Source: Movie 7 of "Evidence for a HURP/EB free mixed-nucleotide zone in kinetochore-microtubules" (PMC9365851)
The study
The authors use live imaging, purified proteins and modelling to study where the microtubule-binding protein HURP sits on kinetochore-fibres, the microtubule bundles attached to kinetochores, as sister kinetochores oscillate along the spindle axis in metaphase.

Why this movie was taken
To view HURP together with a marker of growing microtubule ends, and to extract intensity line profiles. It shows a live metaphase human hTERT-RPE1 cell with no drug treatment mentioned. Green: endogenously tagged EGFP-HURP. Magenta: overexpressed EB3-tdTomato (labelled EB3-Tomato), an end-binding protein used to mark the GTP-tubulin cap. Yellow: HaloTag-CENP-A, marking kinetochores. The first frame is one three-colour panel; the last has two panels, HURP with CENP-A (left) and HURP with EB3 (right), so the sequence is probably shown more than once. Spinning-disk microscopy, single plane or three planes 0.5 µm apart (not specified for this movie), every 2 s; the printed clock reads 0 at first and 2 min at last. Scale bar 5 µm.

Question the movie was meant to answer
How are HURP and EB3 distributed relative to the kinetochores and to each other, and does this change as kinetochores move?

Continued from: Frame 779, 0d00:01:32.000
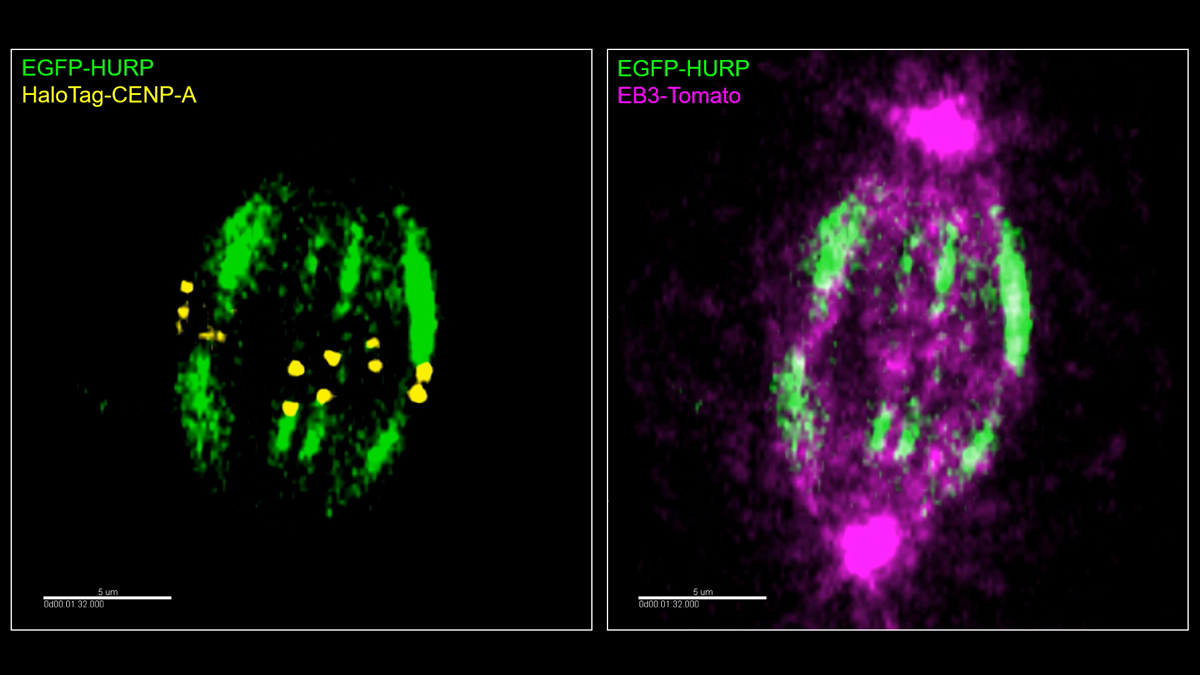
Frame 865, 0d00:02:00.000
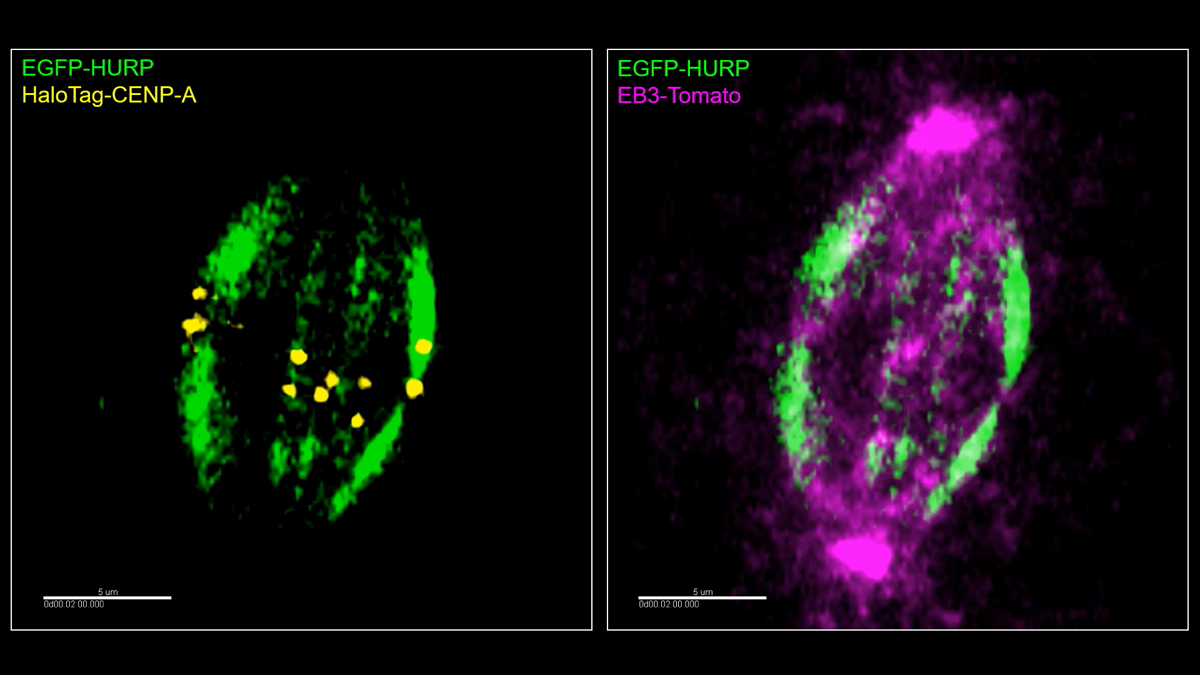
In the replay's last 28 s, the k-fibres below the two leftmost central pairs switch from shortening to growth, and EB3 follows the switch. EB3 leaves the upper sisters and a patch appears at the leftmost pair's lower sister from about 1:36, brightest at 1:40 as that sister stalls and begins to back up. EB3 with HURP then lies at the second pair's lower sister at about 1:44, as that sister turns. By 1:54 EB3 fills HURP-poor fibre directly beneath it. HURP stays behind and its edge recedes slightly poleward, leaving gaps of about 1.5–2 µm, so the fresh lattice probably lacks HURP while carrying EB3 only near its growing end.

The rightmost central pair stays compressed near 0.9 µm until about 1:40, then stretches to 1.5 µm as its lower sister pulls away, with EB3 now favouring its upper, trailing sister. At the right edge, the upper sister climbs about 1 µm into HURP-rich fibre while its partner moves much less.

The final EB3 patch lies mainly between the two leftmost pairs, so it cannot be assigned.

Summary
This bioriented RPE1 spindle stays in metaphase for the whole 2 min, which the movie shows twice. K-fibres link each CENP-A-marked sister to its pole, and their coordinated growth and shortening moves the pairs along the spindle axis. The two leftmost central pairs climb toward the upper pole after their lower sisters back away within about 20 s. They turn between about 44 and 74 s, run about 2 µm toward the lower pole, and begin reversing again from about 1:40. The rightmost central pair follows its own timing: it descends until about 0:20, climbs until about 1:15, and descends mainly after 1:44. At the central pairs' turns the leading sister reverses first, so sister separation falls from about 1.5–1.8 to 0.7–1.0 µm, then recovers as the former trailing sister begins to pull.

HURP stripes mostly stay behind when kinetochores move away from them, their edges receding poleward only slowly. HURP thus probably marks older lattice, which shortening brings to the leader, while growth inserts HURP-poor lattice at the trailing sister. EB3 concentrates at both poles. At kinetochores it flickers from frame to frame, but on average it sits at the trailing sister and changes sides around each turn.

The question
The movie answers this largely for the central pairs. HURP sits close to leading kinetochores and is separated from trailing ones by gaps of roughly 1.5–3 µm, and the gap changes sides after reversal. The frames at 0:56 (second central pair), 1:32 and 2:00 show this best. The right-edge pair is an exception: between about 0:34 and 0:56 it drifts toward the lower pole with HURP still against its trailing sister.

EB3 shows the opposite preference. It is brighter at the trailing than the leading sister in about 90% of moving frames in the second central pair, about 80% in the rightmost and about two thirds in the leftmost. It is clearest on the upper sisters from about 1:00 to 1:36 and on the lower ones after 1:36–1:44, mostly where HURP is scarce, as expected if fresh ends lack HURP. EB3 also overlaps HURP away from kinetochores, extensively at time zero, and sometimes lies near leading sisters. Neighbouring microtubules, overexpression and focus prevent a single frame from reporting growth. An incomplete bias is expected: in an earlier study of human cells EB3 favoured the trailing sister in 67% of tracks (PMC4457160).

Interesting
1. Leading sisters reverse first, relaxing the centromere. Leader k-fibre rescue may therefore initiate turning. Large-scale tracking in human cells found leader-first turns in about 54% of events and trailing-first in 35% (PMC4764575), so the consistency here may reflect the few turns seen. I am confident for the central pairs, less so about generality. Automated three-dimensional sister tracking, with k-fibres severed on one side, would test it.

2. HURP stripe edges recede poleward by about 0.5–1 µm over 20–45 s while kinetochores move 1–2 µm away. The pattern could persist on a fluxing lattice, or be renewed by exchange. In HeLa cells HURP recovers after bleaching with a half-time of about 25 s, and photoactivated HURP moves poleward at 1.5 µm/min, faster than the lattice at 0.7 µm/min (PMC10361663), so exchange is likely. Photobleaching HURP alongside photoactivated tubulin marks on one oscillating k-fibre would separate protein turnover from lattice movement.

3. At the right edge, HURP continues past sister kinetochores, clearest at time zero and again near 2:00. It may bind a bridging fibre as well as k-fibres, although an overlapping fibre at another depth is equally possible; my confidence is low. Super-resolution z-stacks with PRC1 labelling, or PRC1 depletion, would show whether this HURP belongs to bridging microtubules.

